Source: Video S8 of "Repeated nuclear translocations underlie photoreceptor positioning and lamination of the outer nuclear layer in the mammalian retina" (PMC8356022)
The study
The authors film living explanted retinae from newborn mice to follow the nuclei of rod and cone photoreceptors, and use drugs and gene knockdown to test which parts of the cytoskeleton matter for their movement.

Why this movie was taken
It is a check of drug action for the experiments with demecolcine, a microtubule-targeting drug used here at a low dose (45 nM). Rods in the intact explant express EB3-tdTomato from the rod-specific Nrl promoter; EB3 binds microtubule plus ends. The signal is shown in grayscale. Left panel: DMSO (vehicle control). Right panel: after 1 h in 45 nM demecolcine. Each panel shows the apical process of a rod; apical is at the top, basal at the bottom, and the cell body lies below the field of view. Coloured arrowheads, added by the authors, mark plus-end foci (red in the demecolcine panel). Scale bars 1 µm. Clocks are hh:mm:ss and differ between panels: in the last frame the left reads 00:01:45 and the right 00:07:40, so the panels are not time-matched; the left may be looped (unsure).

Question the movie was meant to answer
How do the EB3-tdTomato foci behave over time in the control and in the demecolcine-treated rod?

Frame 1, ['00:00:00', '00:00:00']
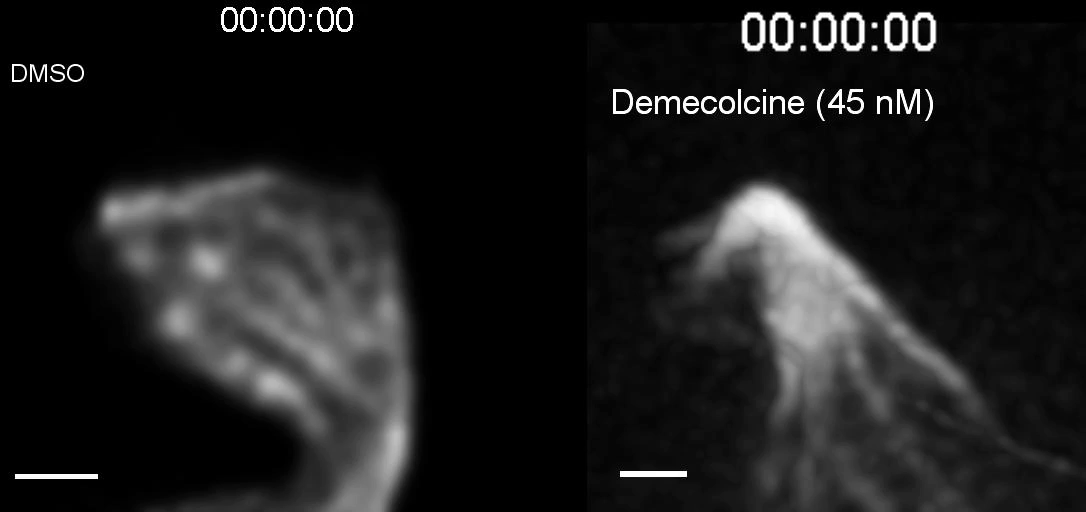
These newborn rods are still positioning their nuclei, and the apical process seen here is the stretch of cell between the nucleus, out of view below, and the apical surface of the retina. In photoreceptors generally, the centrosome sits near the apical tip and microtubules run basally from it, with most plus ends pointing toward the nucleus. They serve as tracks for dynein and kinesin, and their growth and shrinkage may also exert force. EB3 binds the GTP-tubulin-rich cap of a growing end, so a moving EB3-tdTomato focus reports polymerization; a cap that is lost takes its focus with it. When expressed strongly, EB3 also coats the microtubule lattice. Demecolcine binds tubulin, and at nanomolar doses it typically suppresses plus-end dynamics without dissolving the array, which is what this movie checks.

At the start, the control rod holds several discrete foci along one flank, among fainter filaments fanning through the process. The treated rod keeps a microtubule array after 1 h: EB3 labels a dense apical cap, probably near the centrosome, and strands running basally, with fewer distinct foci. Wholesale depolymerization is therefore unlikely. The brighter lattice could reflect expression level or cell shape as much as drug, and whether any plus end is growing cannot be judged from one time point.

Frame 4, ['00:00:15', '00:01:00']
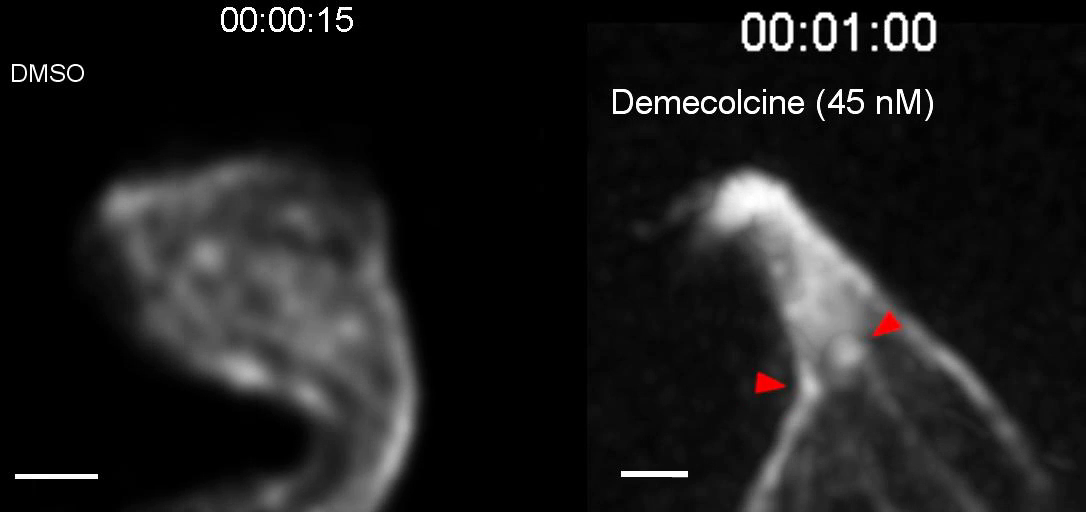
Some plus ends in the control rod appear to turn over within seconds, while other EB3 foci stay put. Spots along the flank and inside the process rearrange between 5 s steps, as expected if caps grow, are lost and form anew. One upper focus, however, holds within about 0.15 µm for the whole 15 s, and from 5 s the brightest flank focus only shifts back and forth by 0.3 to 0.4 µm. The foci are too crowded to trace individual runs or establish a mainly basal direction.

In the treated rod, two marked foci evident by 40 s are still there at 1 min, displaced only a few tenths of a micron, slightly apically if anything. A plus end growing at about 0.1 µm/s, close to the 0.08 µm/s reported for EB3 in retinal ganglion cell neurites (PMC12876149), would cover about 2 µm in that time, so steady growth is unlikely. The foci could be very slow ends, as expected if demecolcine limits tubulin addition, or places where labelled microtubules overlap. The fan of strands also narrows by roughly 15% and shifts apically over the minute, so the small displacement may be the array moving. Sampling every 20 s could miss brief comets.

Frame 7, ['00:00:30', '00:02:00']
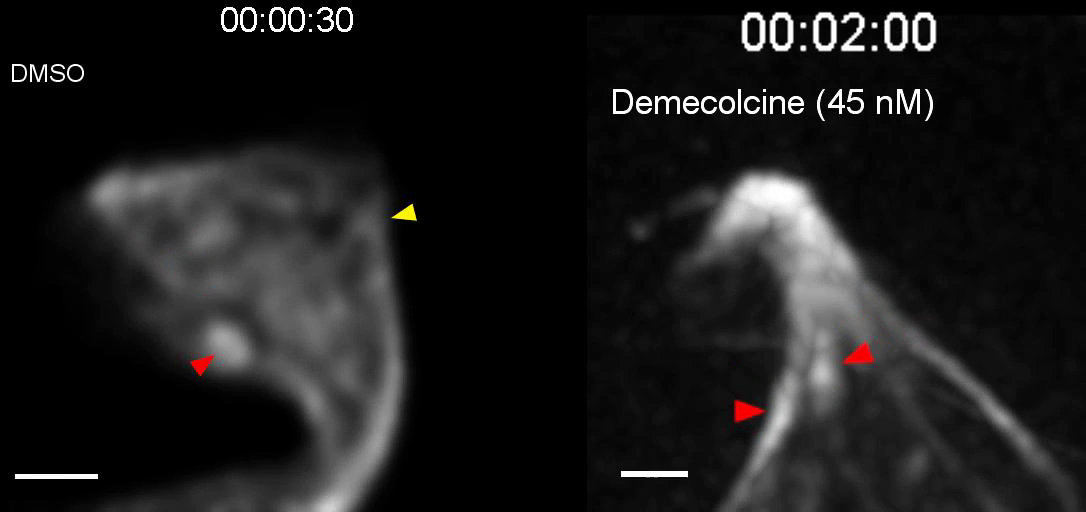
A plus end in the control rod may now be growing basally at an ordinary speed. The authors' red arrowhead advances about 1.1 µm in 10 s, roughly 0.1 µm/s, from the mid-apical process to the flank. It starts on the nearly stationary upper focus, but EB3 remains near that place at 0:25 and only a weak spot lies at the new mark. The bright spot at the flank by 0:30 appears as the long-standing flank focus is lost slightly farther basally, so it could be that focus displaced apically. A single continuous run is therefore plausible but not secure. A second candidate is newly marked near the opposite edge, where no distinct focus yet stands out.

In the treated rod, the same two foci persist for the whole minute and shift only about 0.5 µm basally, near 0.01 µm/s. This reverses the slight apical drift noted before. Because both move in nearly the same direction as the strand's bend straightens, the array may be deforming rather than its ends growing. The inner focus stretches into a streak, so slow growth remains possible. A faint EB3 patch also shows on a more basal strand by 2:00. Either way, demecolcine probably suppresses elongation while sparing the array.

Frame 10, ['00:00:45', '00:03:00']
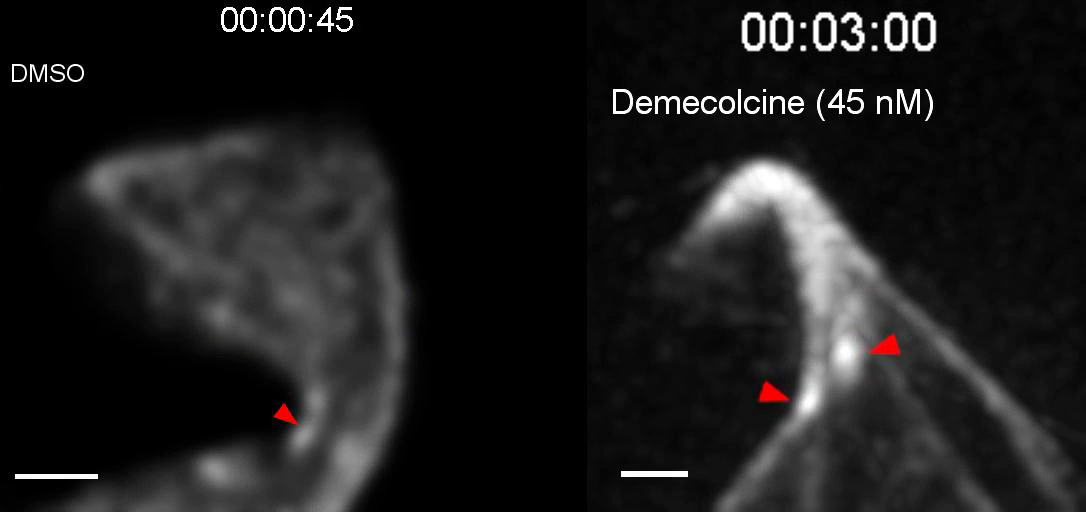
The control rod's marked plus ends continue toward the nucleus, but the evidence for each run is thin. The authors' red-marked EB3 focus follows the curved flank into the narrowing process, covering about 1.4 µm in 15 s (0.09 µm/s). Most of that distance is one 5 s step in which a spot remains near the old position, so this could be two ends. The yellow mark moves basally along the opposite edge at about 0.1 µm/s for 10 s, yet a clear focus is seen there only at 0:35, at a place already faintly bright 5 s earlier, so it could be a spot that brightened and faded in place. The process itself also deforms: its concave flank draws apically by about 0.4 µm.

In the treated rod, both foci persist and become more compact but move only about 0.5 µm in a minute, sideways and slightly apically. They shift together while the strand bends again and the cap edges apically, which favours array deformation over growth; very slow growth or bundle overlap remains possible. Beyond them, the faint basal patch becomes a tight arc at 2:20, with a radius near 0.4 µm, then a blurred patch that has almost faded by 3:00. It may be a curled microtubule: in HeLa cells, 30–80 nM colcemid makes microtubules abnormally curved (PMC8665533).

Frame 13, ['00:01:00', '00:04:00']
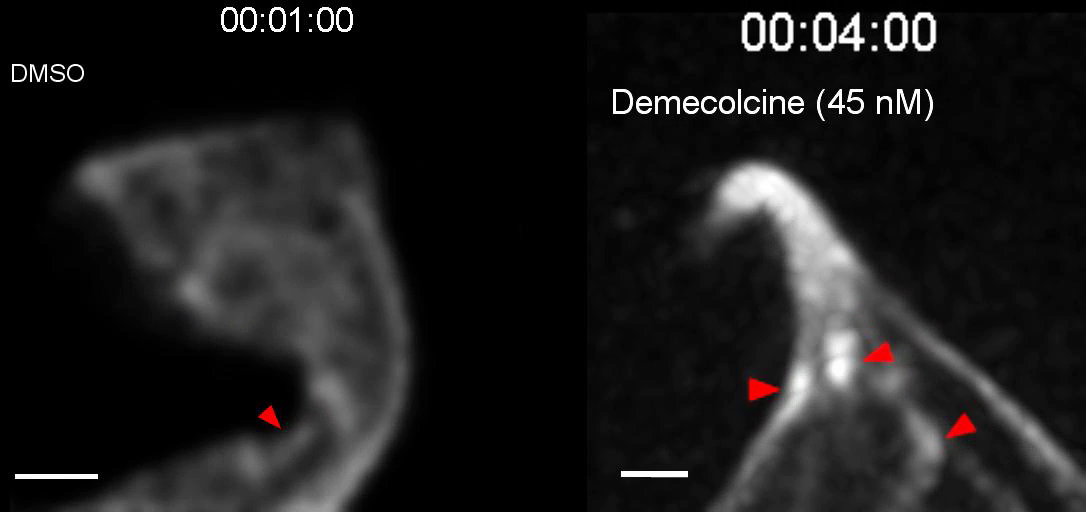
A growing plus end in the control rod appears to stall and may then lose its cap. The red-marked EB3 focus, which had run basally at about 0.1 µm/s, creeps no more than 0.2 to 0.3 µm along the flank in 15 s and fades to a faint streak. That fits a switch to pause or shrinkage, though it could also have left focus. A focus on the flank nearer the apical end is detectable at every step, shifting 0.3 to 0.4 µm between frames and varying in brightness, and another bright spot past the bend stays almost in place until 0:55. Control foci are therefore not all on basal runs.

In the treated rod, a third focus is marked on the curved basal strand by 3:20, where the faint patch and arc had been; it then holds within about 0.2 µm for 40 s. Its sharp rise at 3:40 is partly display contrast, since the whole frame is stretched, but it is still brighter than before at 4:00. EB3 can therefore accumulate again at one site without clear elongation. The inner focus nearly vanishes at 3:20, when the outer strand brightens into a streak, then returns as a doublet. It may have merged with that strand or reformed, so continuous persistence is less certain. Outer and inner foci end only about 0.3 µm from their starts, in opposite directions, so uniform array drift cannot explain both.

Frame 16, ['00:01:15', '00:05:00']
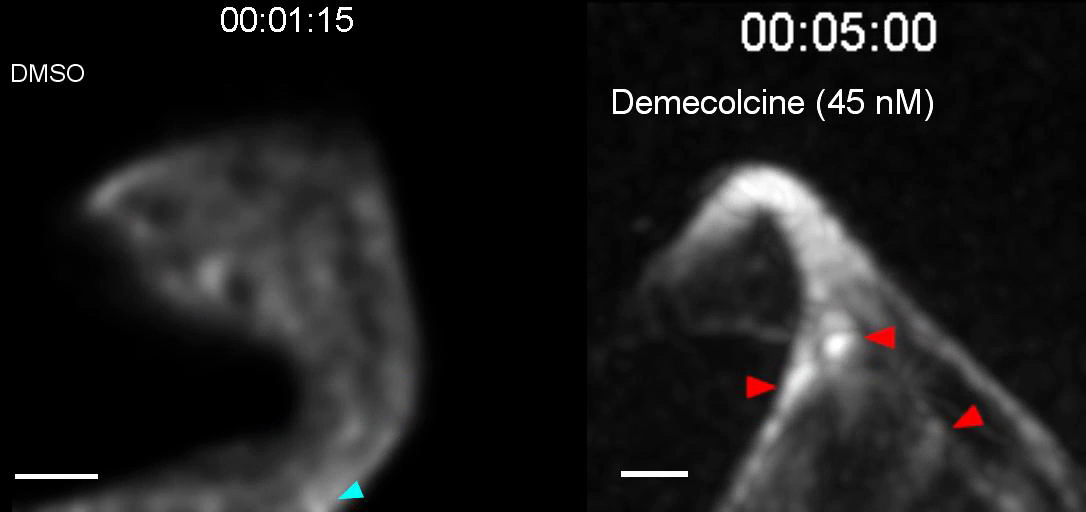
A plus end in the control rod makes the clearest sustained run yet. The cyan-marked EB3 focus follows the outer flank basally for about 1.8 µm in 10 s, in two similar steps (nearly 0.2 µm/s), as expected for continuous tubulin addition toward the nucleus. The red mark reappears about 0.9 µm farther basally within 5 s, but no focus stands out there, so renewed growth is no better supported than cap loss at 1:00. Nearer the apical end, the flank focus brightens and fades almost in place.

In the treated rod, the three marked foci shift only 0.1 to 0.4 µm over a minute. The inner doublet breaks into a small cluster, then becomes one compact spot, while the basal focus dims. EB3 thus redistributes locally without net elongation, consistent with suppressed plus-end growth. The cap's longer arm and a thin new filament appear together by 4:40, more likely from tilt or refocusing than polymerization.

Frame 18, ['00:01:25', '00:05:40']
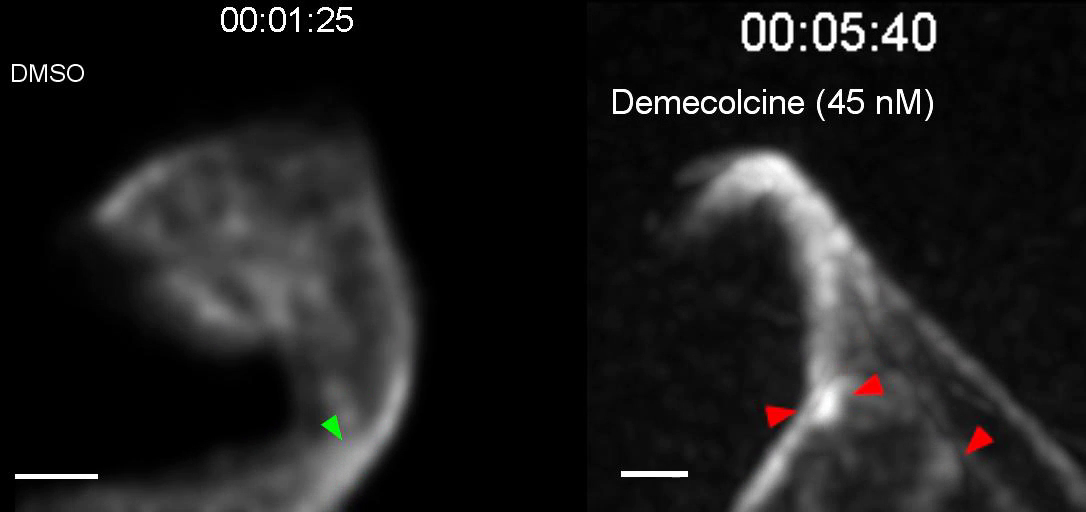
A plus end in the control rod may be starting another run toward the nucleus. The cyan-marked end is no longer marked, probably because it grew past the field's basal edge, where it was last seen. A new green-marked EB3 focus is first seen as a short, clear streak across the narrowing process. Its mark then shifts about 0.5 µm basally in 5 s (0.09 µm/s), but by 1:25 no separate focus can be told from the brightening flank. That rate fits ordinary growth, but it rests on one step and on the authors' mark.

In the treated rod, the inner focus makes its largest shift so far, about 0.8 to 0.9 µm basally in 40 s (0.02 µm/s), and merges with the outer one into one elongated spot. The outer and basal foci also shift basally by about 0.5 µm as the inner strand straightens, so much of this is probably array deformation. The inner focus's extra travel could be slow growth or sliding, so suppression looks strong but not necessarily complete. The thin lateral filament fades, as expected if tilt or refocusing had revealed it.

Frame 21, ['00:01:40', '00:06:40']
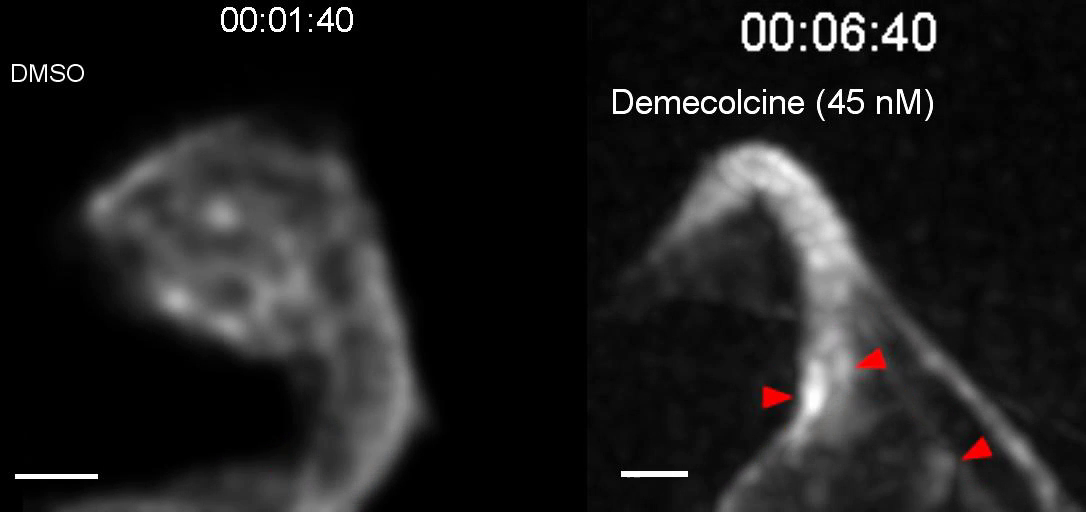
The control rod gives only weak evidence of further basal growth. The green mark advances in two even steps, about 0.85 µm in 10 s (0.09 µm/s, matching its first step), but no separate EB3 focus can be resolved from the bright flank at either mark. By 1:40 it is unmarked, having neared the field's basal edge, so exit or cap loss is possible. Nearer the apical surface, a focus about 0.9 µm below the apical edge sharpens over 10 s while staying almost in place. It could be an EB3 pool at the basal body, since EB3 has been found at the photoreceptor connecting cilium (PMC4370678), or an end growing along the viewing axis.

In the treated rod, the outer and inner foci separate again, most clearly at 6:20, so their apparent merger was more likely overlap; by 6:40 the inner one is faint beside a bright outer streak. The inner focus's net shift is now about 0.4 to 0.7 µm apically, weakening my suggestion of slow basal growth. In the last 20 s all three foci move apically, by roughly 0.3 to 0.8 µm, as expected if the array deforms. The basal focus nets only about 0.1 µm over the minute. Demecolcine thus still leaves EB3-labelled microtubules without sustained elongation.

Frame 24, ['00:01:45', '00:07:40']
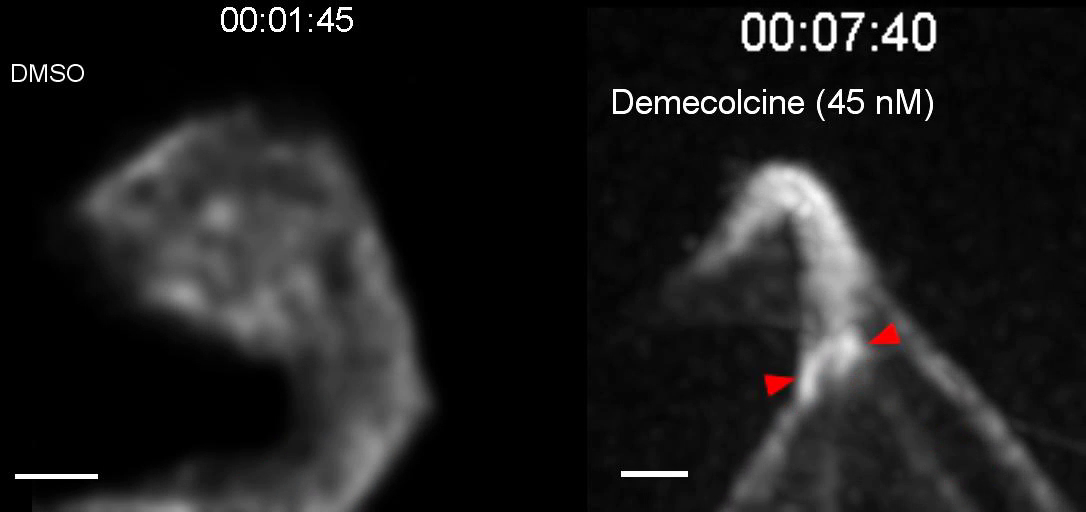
Plus ends in the treated rod still do not visibly elongate. The outer and inner EB3 foci shift basally by 0.2 to 0.4 µm in the first 20 s, then back apically, ending about 0.25 to 0.4 µm nearer the apical surface. Meanwhile the cap sinks basally by roughly 0.3 µm, so the stretch between cap and foci shortens, the opposite of growth toward the nucleus. Their shared reversal points to bending or tilt of the array. The basal focus loses its mark after 7:00; a faint patch lingers at 7:20 and is indistinct by 7:40, through cap loss or defocus.

The control rod gives only one more 5 s step: the near-apical focus stays put but dims, while neighbouring spots blur and rearrange. Its clock then holds at 1:45, so the stillness is the end of the recording, not arrested growth.

Overall, marked control ends run at about 0.1 to 0.2 µm/s, although some control foci also stay in place for tens of seconds. Marked foci under demecolcine mostly jitter on a retained array. This supports suppressed plus-end growth without wholesale depolymerization, but 20 s sampling could miss brief runs: EB1 comets last only about 3 s in cells given low-dose nocodazole, which also binds tubulin (PMC8657032).

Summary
The rod's apical process carries a microtubule array that probably serves as track, and perhaps as a source of force, for nuclear movement. EB3-tdTomato marks growing plus ends and, more faintly, the lattice.

In the control rod, EB3 foci rearrange within seconds. The cyan-marked end gives the clearest run, about 1.8 µm basally in 10 s (1:05–1:15). The red mark runs basally at about 0.1 µm/s (0:20–0:45), though possibly across more than one end, then slows and fades by 1:00. The yellow and green marks move at similar rates but are each resolved as a clear focus at only one time point. Marked ends head toward the nucleus, as expected if microtubules are anchored apically. Other control foci stay nearly in place for tens of seconds, and the process itself deforms.

In the treated rod, the dense apical cap and basal strands survive to 7:40. Two foci marked from 0:40 remain near where the strands diverge, with the inner one intermittently indistinct. A third, marked from 3:20 to 7:00, lies where a faint patch and a tight arc were already visible at 2:00–2:40. All shift back and forth, often together as the array bends, without sustained elongation. Demecolcine therefore probably suppresses tubulin addition while sparing the polymer, as nanomolar colcemid does in HeLa cells (PMC8665533).

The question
Partly answered. Marked control foci run basally at about 0.1–0.2 µm/s and are followed for 10–25 s before being lost; 1:05–1:15 shows this best. Demecolcine foci persist for minutes and mostly jitter within about 0.5 µm, with little net travel (2:00, 4:00, 5:40, 7:40). The largest basal shift, about 0.8 to 0.9 µm by 5:40, reversed afterwards.

Limits remain: one rod per condition, no pre-drug recording of the treated cell, and sampling every 20 s rather than 5 s. EB1 comets last only about 3 s in cells under low-dose nocodazole (PMC8657032), so short residual runs would be missed here. The control also holds near-stationary foci, so the contrast depends on the moving ones, and several of those rest on the authors' marks.

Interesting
1. Long-lived foci under demecolcine sit where strands diverge (4:00–7:40). They could be bundle overlaps, crosslinked junctions or very slow ends; EB3 normally leaves paused ends, so I favour overlap, with low confidence. Photobleaching EB3 beside a tubulin label would separate exchange at caps from lattice binding.

2. The treated array narrows from a broad fan to a hooked stalk, mostly between 0:00 and 2:40, and a basal strand curls into an arc of about 0.4 µm radius at 2:20. Colcemid at 30–80 nM raises microtubule curvature in HeLa cells (PMC8665533), so the drug may let motors or actomyosin bend microtubules, but tilt or tissue drift could explain it. Confidence is low to moderate. Volumetric imaging with a membrane label, then dynein or myosin II inhibition, would test this.

3. A near-apical control focus stays almost in place while brightening and dimming (faint at 1:20, clearest at 1:40), and a focus sat at a similar depth, about 1 µm below the apical edge, at 0:00–0:20. It could be EB3 at a centrosome or basal body, since EB3 is found at the photoreceptor connecting cilium (PMC4370678), or an end growing along the viewing axis. Confidence is low. A centrin co-label and fast z-stacks would decide.

